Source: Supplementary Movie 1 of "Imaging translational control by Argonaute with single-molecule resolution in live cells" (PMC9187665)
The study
The authors build a reporter mRNA whose translation and binding by a chosen protein can be followed together in living human U2OS cells, and use it to test what the silencing protein Argonaute2 (Ago2) does to single mRNAs.

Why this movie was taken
It is part of the first description of the reporter. One untreated cell is shown about 4 h after loading. Red: reporter mRNA, labelled by JF646 HaloTag-MCP on MS2 stem loops. Green: translation, reported by Cy3 anti-FLAG Fab binding the FLAG-tagged KDM5B reporter, a nuclear protein when mature. Blue: EGFP-Ago2 fused to λN, which tethers it to BoxB loops in the mRNA. Four panels: merge (top left), then mRNA (top right), translation (bottom left) and tetherable Ago2 (bottom right) in grey. Numbered circles follow individual mRNAs picked by the authors. One cell volume every 2 s for 40 s; the file seems to repeat this sequence. Scale bar is not stated for the movie (10 µm in the matching figure).

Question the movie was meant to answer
Can mRNA, translation and Ago2 signals be followed together at single mRNAs, and which signals does each circled mRNA carry?

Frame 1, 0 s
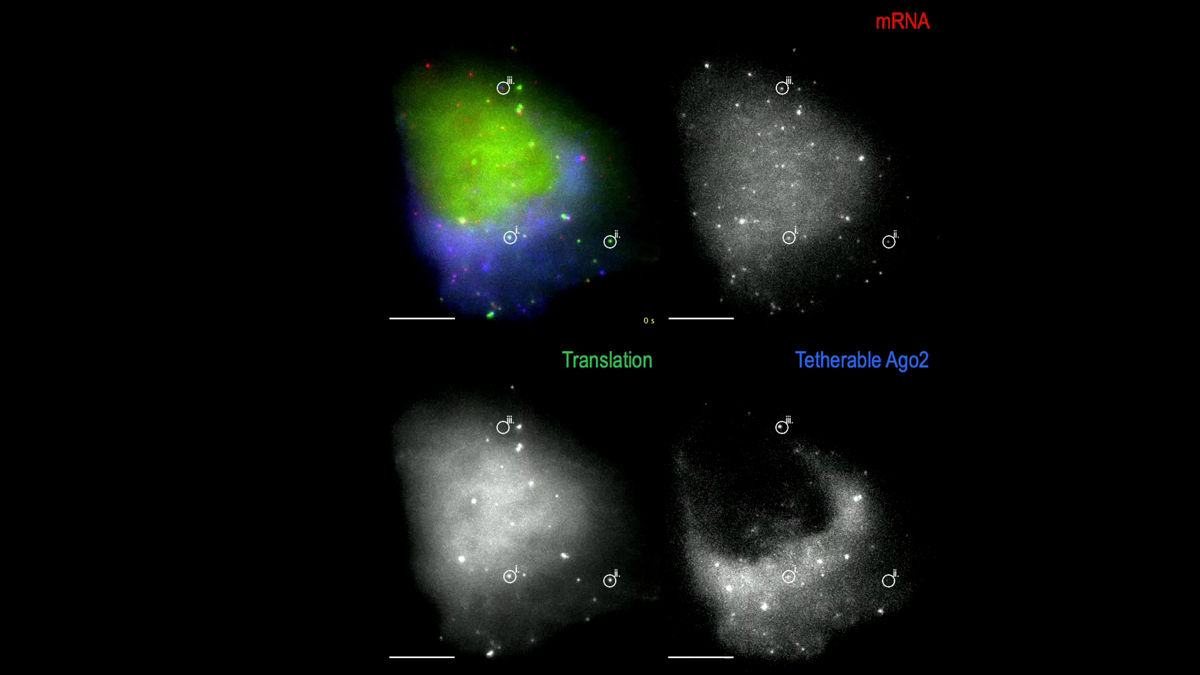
This U2OS cell is handling single copies of a reporter mRNA while Argonaute2 has access to them. Ribosomes on a translating copy extend nascent chains whose FLAG epitopes emerge first and bind Fab, so a translation spot on an mRNA marks a polysome. Released KDM5B carries its Fab into the nucleus. Ago2 is normally guided to targets by small RNAs and, in other work, recruits TNRC6 and deadenylases that repress translation and promote decay (PMC7917804); here λN–BoxB tethering bypasses the guide. The experiment asks whether Ago2 occupancy and translation can be read on the same molecule.

About 4 h after loading, the cell is already making protein: Fab signal fills the nucleus, consistent with accumulated mature KDM5B, though free Fab probably contributes. Ago2 is mostly cytoplasmic, leaving the nucleus dark. The mRNAs are in different states. mRNA i carries translation signal and a weak Ago2 spot that still stands above the dense cytoplasmic pool around it; ii is translating without detectable Ago2; iii carries Ago2 but no detectable translation. The brightest Ago2 foci may hold many molecules, perhaps in P-bodies, which no marker here tests. One frame cannot exclude chance overlap; shared movement would argue for real binding.

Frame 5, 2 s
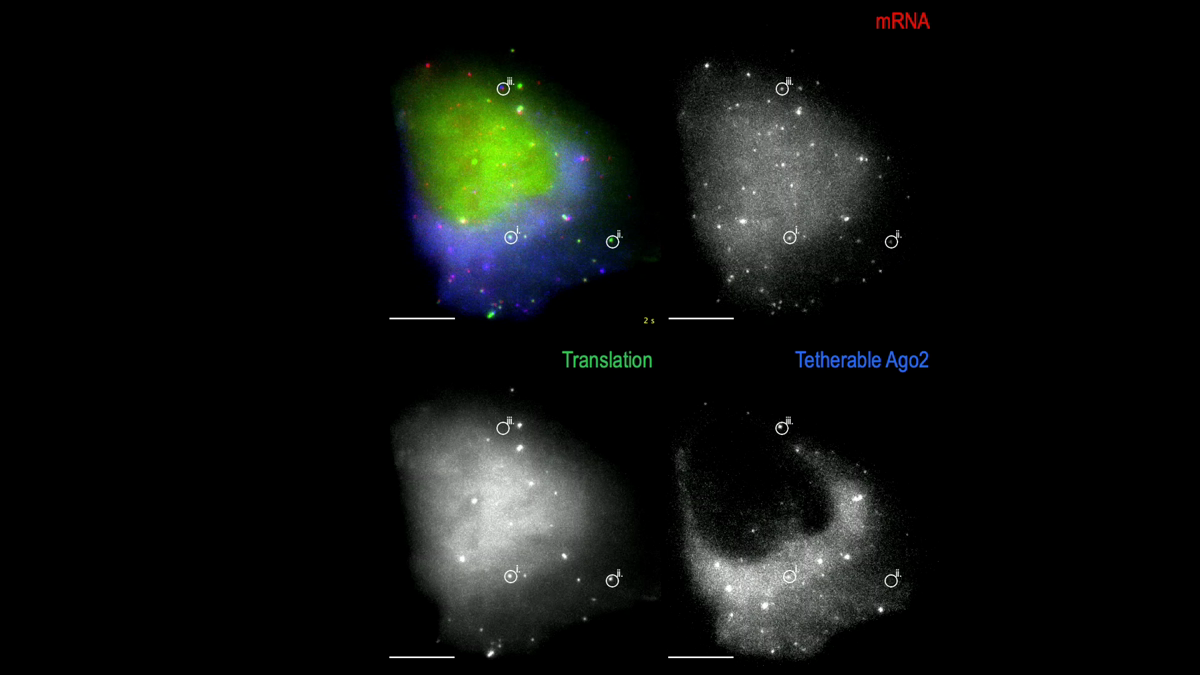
The circled mRNAs keep their states while jostling in the cytoplasm, which is expected over 2 s: human ribosomes add roughly 3–13 amino acids per second in other work, about 10 on a FLAG-KDM5B reporter (PMC6816579), so each ribosome adds only about 1% of the chain and a polysome's Fab signal should barely change. mRNA ii moves most, about 0.35 µm if the bar is 10 µm. Its translation spot shifts only about half as far, in a somewhat different direction, but stays within about 0.3 µm of the mRNA, so this step alone is weak evidence that the nascent chains are attached. The spot now sits slightly off the mRNA's centre, perhaps because a large polysome is extended or because it moved between channel exposures. It still shows no detectable Ago2.

mRNA i hardly moves, perhaps hindered by the crowded perinuclear cytoplasm, and keeps its translation and weak Ago2 signals. mRNA iii keeps Ago2 and remains without detectable translation. Because i and iii barely moved, their overlap with Ago2 persists but is not yet tested by shared motion.

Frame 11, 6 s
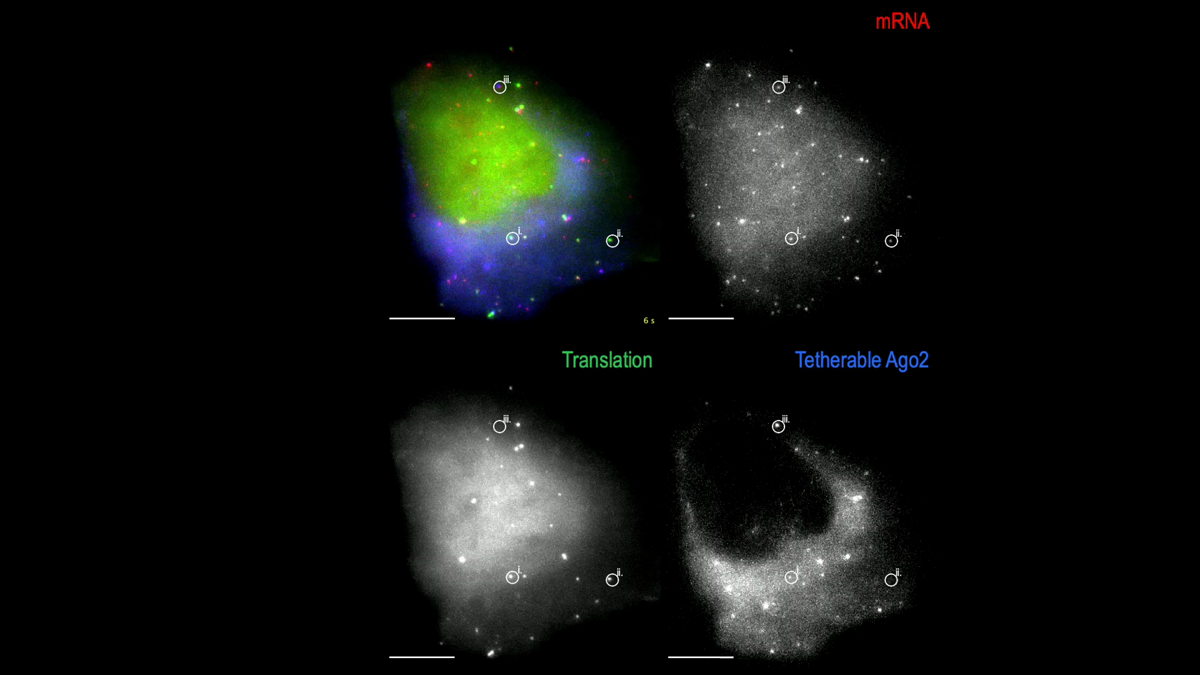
The Argonaute on mRNA iii now passes a motion test. Over 4 s the mRNA shifts about 0.55 µm (if the bar is 10 µm), farther than its neighbours, and the Ago2 spot goes with it, as λN–BoxB tethering predicts. A chance neighbour should have separated. It still shows no detectable translation, which fits Ago2 repression but could also be an mRNA that was already silent.

mRNA i drifts about 0.25 µm with its translation and weak Ago2 signals, suggesting that polysome and Ago2 can share one transcript, though so small a step is weaker evidence. mRNA ii hardly moves, keeps translating and still lacks Ago2. Its translation spot remains off-centre even at rest, and iii's Ago2 is displaced by a constant amount, so channel misalignment now seems likelier than the extended polysome or movement suggested earlier.

Near iii, a bright translation site opens from a touching pair into two spots about 0.85 µm apart. The mRNA signal there also shows two spots, one bright and one dim, so these are probably polysomes on separate transcripts. A small Ago2 focus sits with the brighter mRNA, not midway between the two.

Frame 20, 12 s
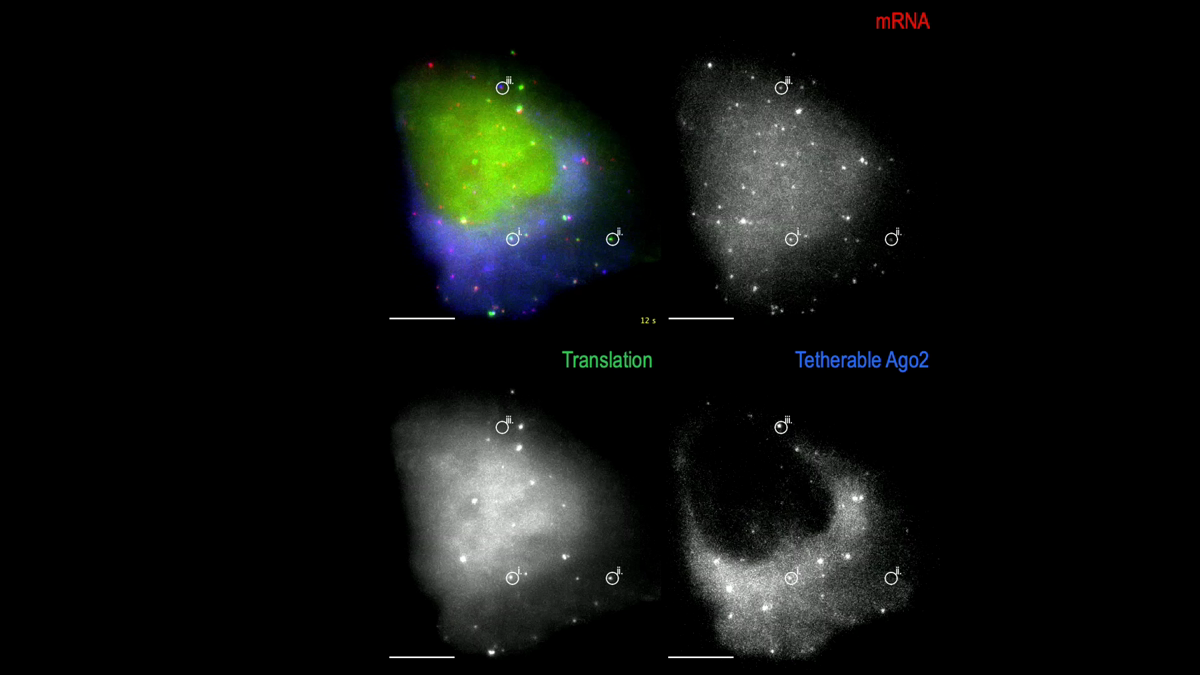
The cell's individual transcripts keep their translational and Argonaute states, so over 12 s neither Ago2 exchange nor a translational switch is seen on the circled mRNAs. mRNA iii shifts another 0.35 µm or so (if the bar is 10 µm) and Ago2 again goes with it, still without detectable translation. This second shared displacement strengthens the case for tethering, but not for Ago2 having caused the silence. mRNAs i and ii shift no more than about 0.2 µm; i keeps translation plus weak Ago2, ii translation without detectable Ago2.

The paired translation spots near iii close from about 0.85 to 0.45 µm and merge into one elongated spot, and their two mRNA spots merge as well. Two transcripts confined in the same neighbourhood, or loosely linked, would do this, as would one passing above the other.

Beside the nucleus, an elongated Ago2 focus separates into two. One overlaps a bright reporter mRNA; the other has no clear mRNA and may hold Ago2 on endogenous targets or in a P-body.

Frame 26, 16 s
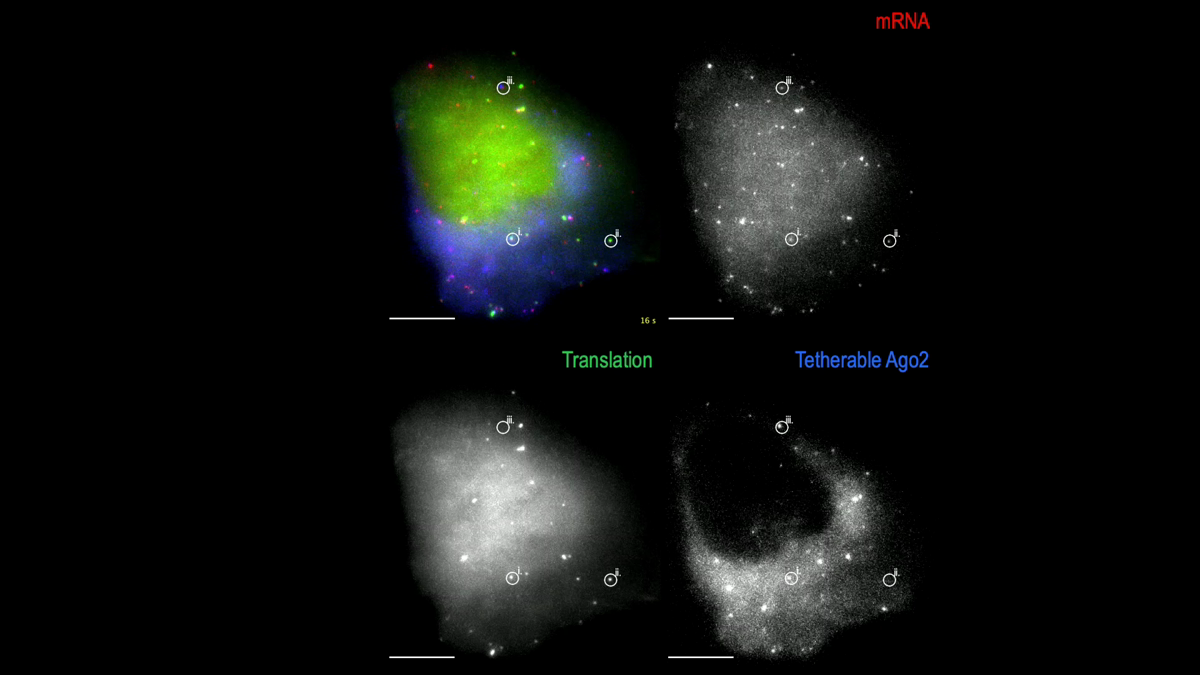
The circled transcripts hold their states again over these 4 s: i keeps translation with weak Ago2, ii translation without detectable Ago2, iii Ago2 without detectable translation. mRNA ii moves about 0.4 µm (if the bar is 10 µm) while its nascent-chain signal moves only about half as far, so the two stay close but this step is not a clean test of attachment; i and iii hardly move. The translation spot on ii now sits nearer the mRNA's centre, so fixed channel misalignment cannot alone explain its offset. A flexible polysome, movement between exposures or localization error probably contributes.

The translating pair near iii begins to draw out again, to about 0.6 µm, and the mRNA signal draws out with it into a bright and a dim spot, as it did earlier, supporting two transcripts, each probably with its own ribosomes. Their repeated parting and rejoining suits shared confinement or loose linkage better than a single chance crossing.

The two Ago2 foci beside the nucleus draw close again, so their earlier separation was not lasting either.

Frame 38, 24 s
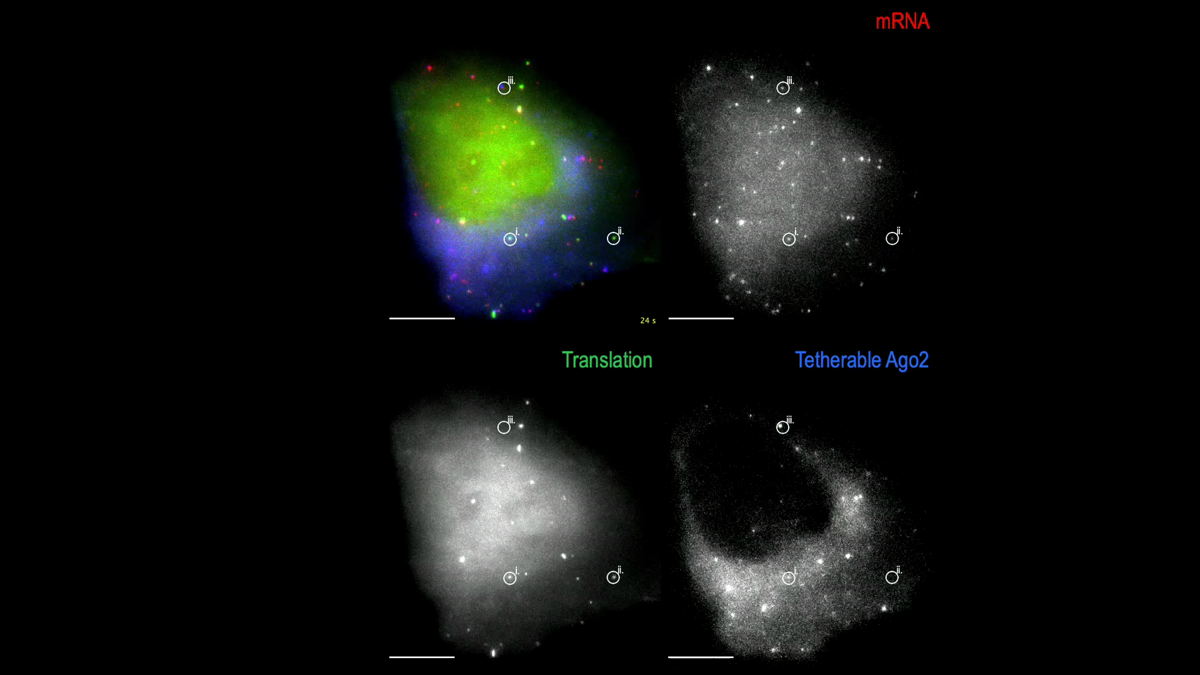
The circled transcripts keep translating or silent as before, but the Ago2 on mRNA i proves unsteady: it sinks close to the cytoplasmic level at 18 and 20 s and is back by 22–24 s, while its translation signal hardly changes. Brief loss and rebinding is possible, but focus or noise near the detection limit is likelier. mRNA i steps about 0.3 µm (if the bar is 10 µm). mRNA ii makes a longer excursion, about 0.85 µm outward, and then partly returns. Its nascent-chain signal follows outward by about 0.7 µm, as expected for an attached polysome, but stays out while the mRNA spot steps back. The reversal of the mRNA fits confined diffusion better than motor-driven transport. Ago2 remains undetectable on it. mRNA iii hardly moves, so it adds no new test of tethering.

The translating pair near iii parts to almost 0.9 µm, then turns and closes up again, supporting confinement or linkage. The Ago2 focus that overlaps it stays with the brighter mRNA of the pair.

Beyond the perinuclear Ago2 foci, one or two more mRNAs come into view by 20–24 s without clear translation or Ago2, probably by diffusing into the imaged volume.

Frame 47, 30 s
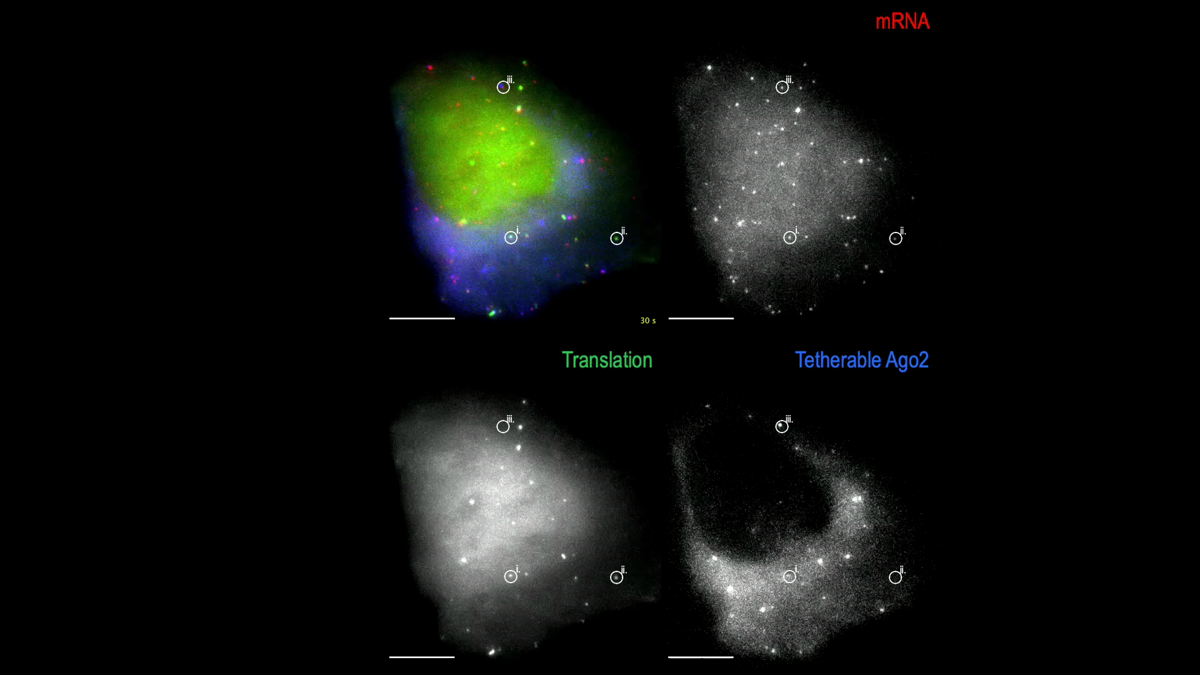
The three circled transcripts keep their states through another 6 s: i is translating with weak Ago2, ii is translating without detectable Ago2, and iii carries Ago2 without detectable translation. mRNA ii moves outward again by about 0.4 µm (if the bar is 10 µm), and its nascent-chain signal follows by about 0.3 µm. Going out, back and out again suits passive wandering of this mRNA in the thin peripheral cytoplasm. mRNA i moves about 0.3 µm and keeps both signals; iii barely moves.

At the lower nuclear border, the bright mRNA spot with translation signal spreads into two. Several transcripts were therefore probably clustered there, and translation marks only part of the group, so a bright mRNA focus need not be one molecule. The Ago2 on the translating pair near iii persists on the brighter mRNA, making chance overlap less likely.

Beyond the perinuclear Ago2 foci, about three outer mRNAs remain in view; one of them dims as it moves, fitting exchange with out-of-focus cytoplasm better than decay, though dye blinking could contribute.

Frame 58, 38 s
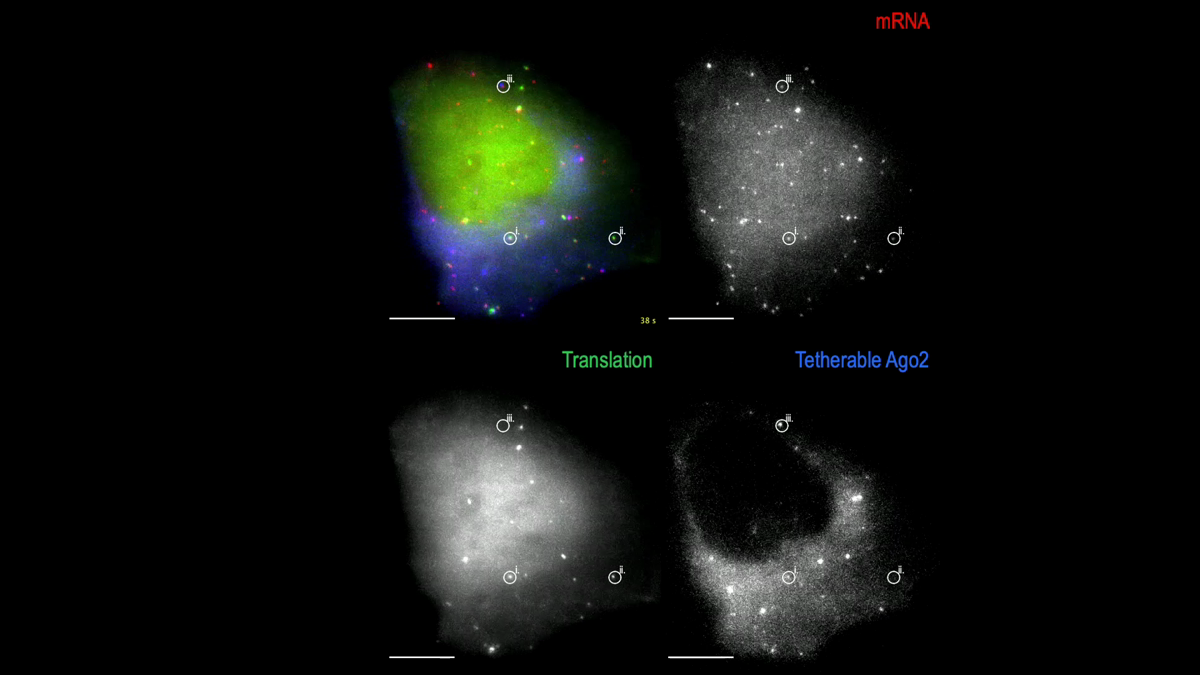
The three circled transcripts keep their states, moving no more than about 0.3 µm (if the bar is 10 µm), so across 38 s no translational switch is seen, and the only change in Ago2 is the brief dip on i. That shows signals persisting on single mRNAs, not what Ago2 does to them, since repression or decay may need minutes to hours.

An uncircled mRNA at the lower nuclear edge, farthest from the translating copies, supplies another test of tethering. It shifts about 0.5 µm and its Ago2 focus goes with it, without clear translation. A second mRNA moves about 1.7 µm to lie beside it, so the two move independently while Ago2 stays with the first.

Nearer i, a translation spot and an Ago2-bearing mRNA without clear translation remain within about 1 µm of each other, suggesting that state belongs to the transcript rather than to the local cytoplasm.

The cluster at the lower nuclear border partly closes up again. A bright Fab spot over the nucleus, still until now, drifts about 0.75 µm without clear mRNA; it may be aggregated or mature KDM5B rather than translation.

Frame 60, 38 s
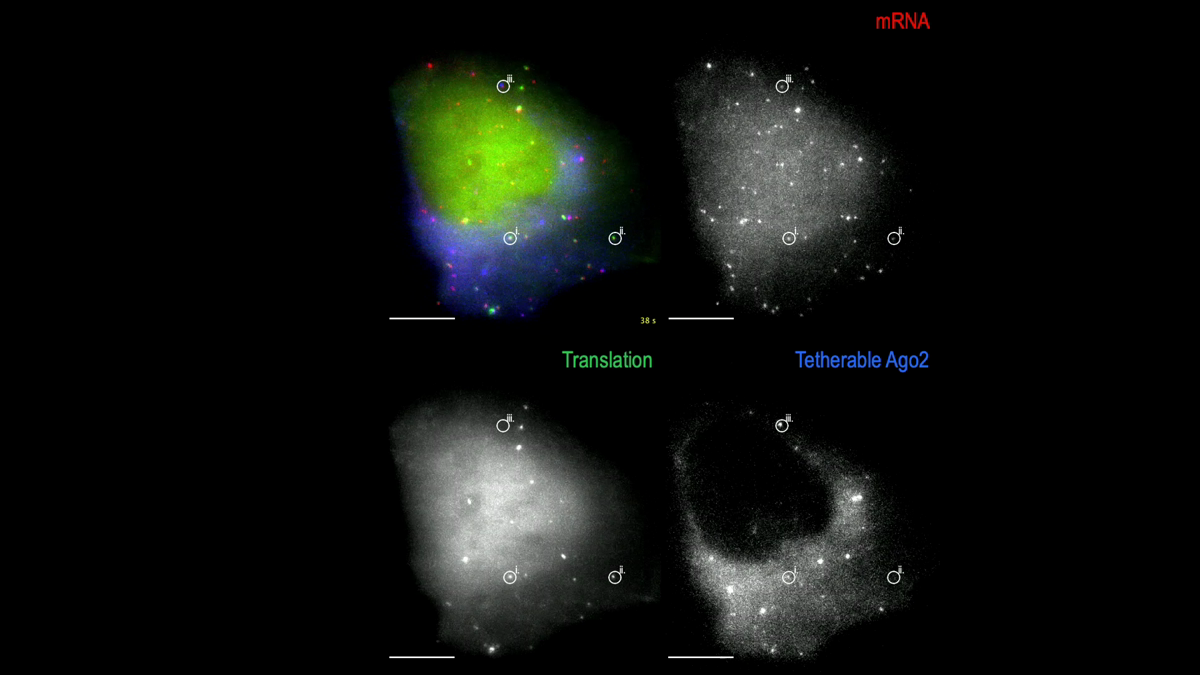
The cell shows no new behaviour here: the clock still reads 38 s and every mRNA, translation site and Ago2 focus is unchanged, so this is the same time point held on screen. Even freely wandering transcripts such as ii have not moved, so the stillness says nothing about confinement, and the unchanged signals add no evidence for stable Ago2 binding or steady translation.

The states therefore stand as last described: i translating with weak Ago2, ii translating without detectable Ago2, iii carrying Ago2 without detectable translation.

One detail refines the earlier reading of the Fab spot over the nucleus. It lies within a rounded patch where the nuclear Fab signal is dimmer, probably a nucleolus that largely excludes KDM5B and Fab. With no clear mRNA there, a local accumulation of labelled protein or Fab remains likelier than a polysome, though the spot could lie above or below the nucleus.

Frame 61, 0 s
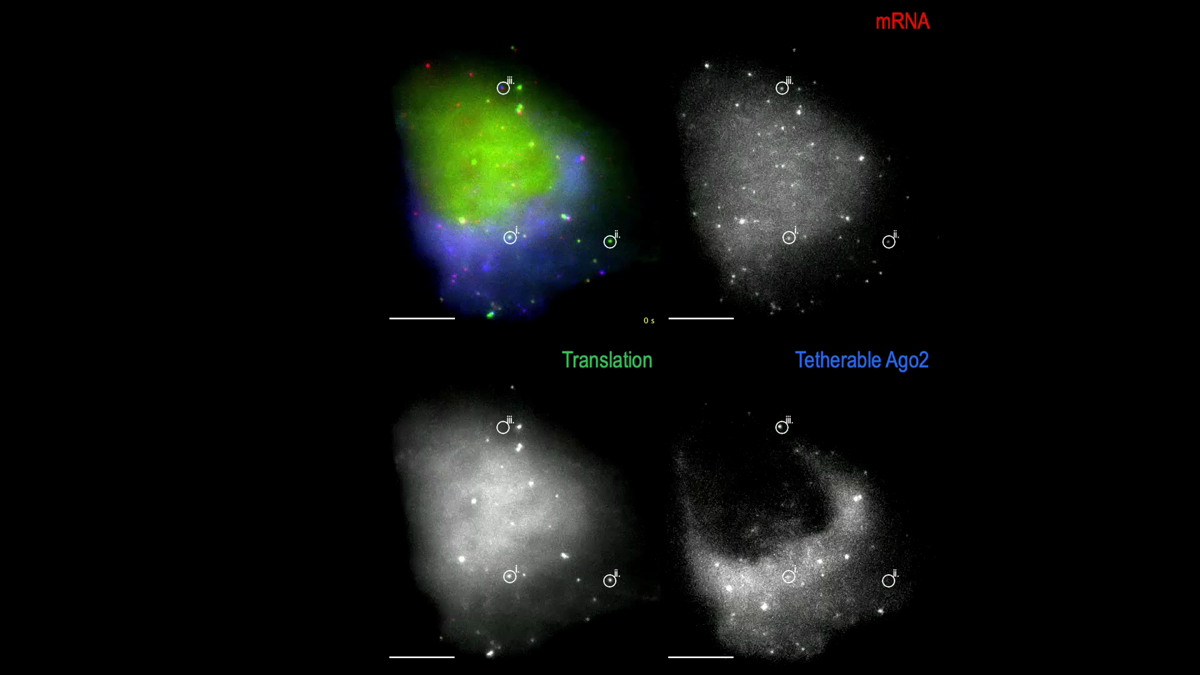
The cell has not jumped back; the clock returns to 0 s because the sequence restarts, so this comparison sets the beginning of the record against its end. All three circled transcripts carry the same signals at both ends: i translation with weak Ago2, ii translation without detectable Ago2, iii Ago2 without detectable translation.

Transcript ii ends only about 0.9 µm from its start (if the bar is 10 µm), less than its back-and-forth excursions add up to, which suits passive wandering. i and iii end within about 0.3 µm of their starts, as expected for transcripts held in crowded or confining cytoplasm.

The Ago2-poor nucleus has a more complete, sharper cytoplasmic rim at 38 s than at 0 s. A change of focus is likelier than Ago2 relocating. Cytoplasmic Ago2 is also about 15% dimmer at 38 s, as EGFP bleaching would produce. The translation spots on ii and i are dimmer too, which need not mean fewer nascent chains; focus or loss of Fab dye could contribute.

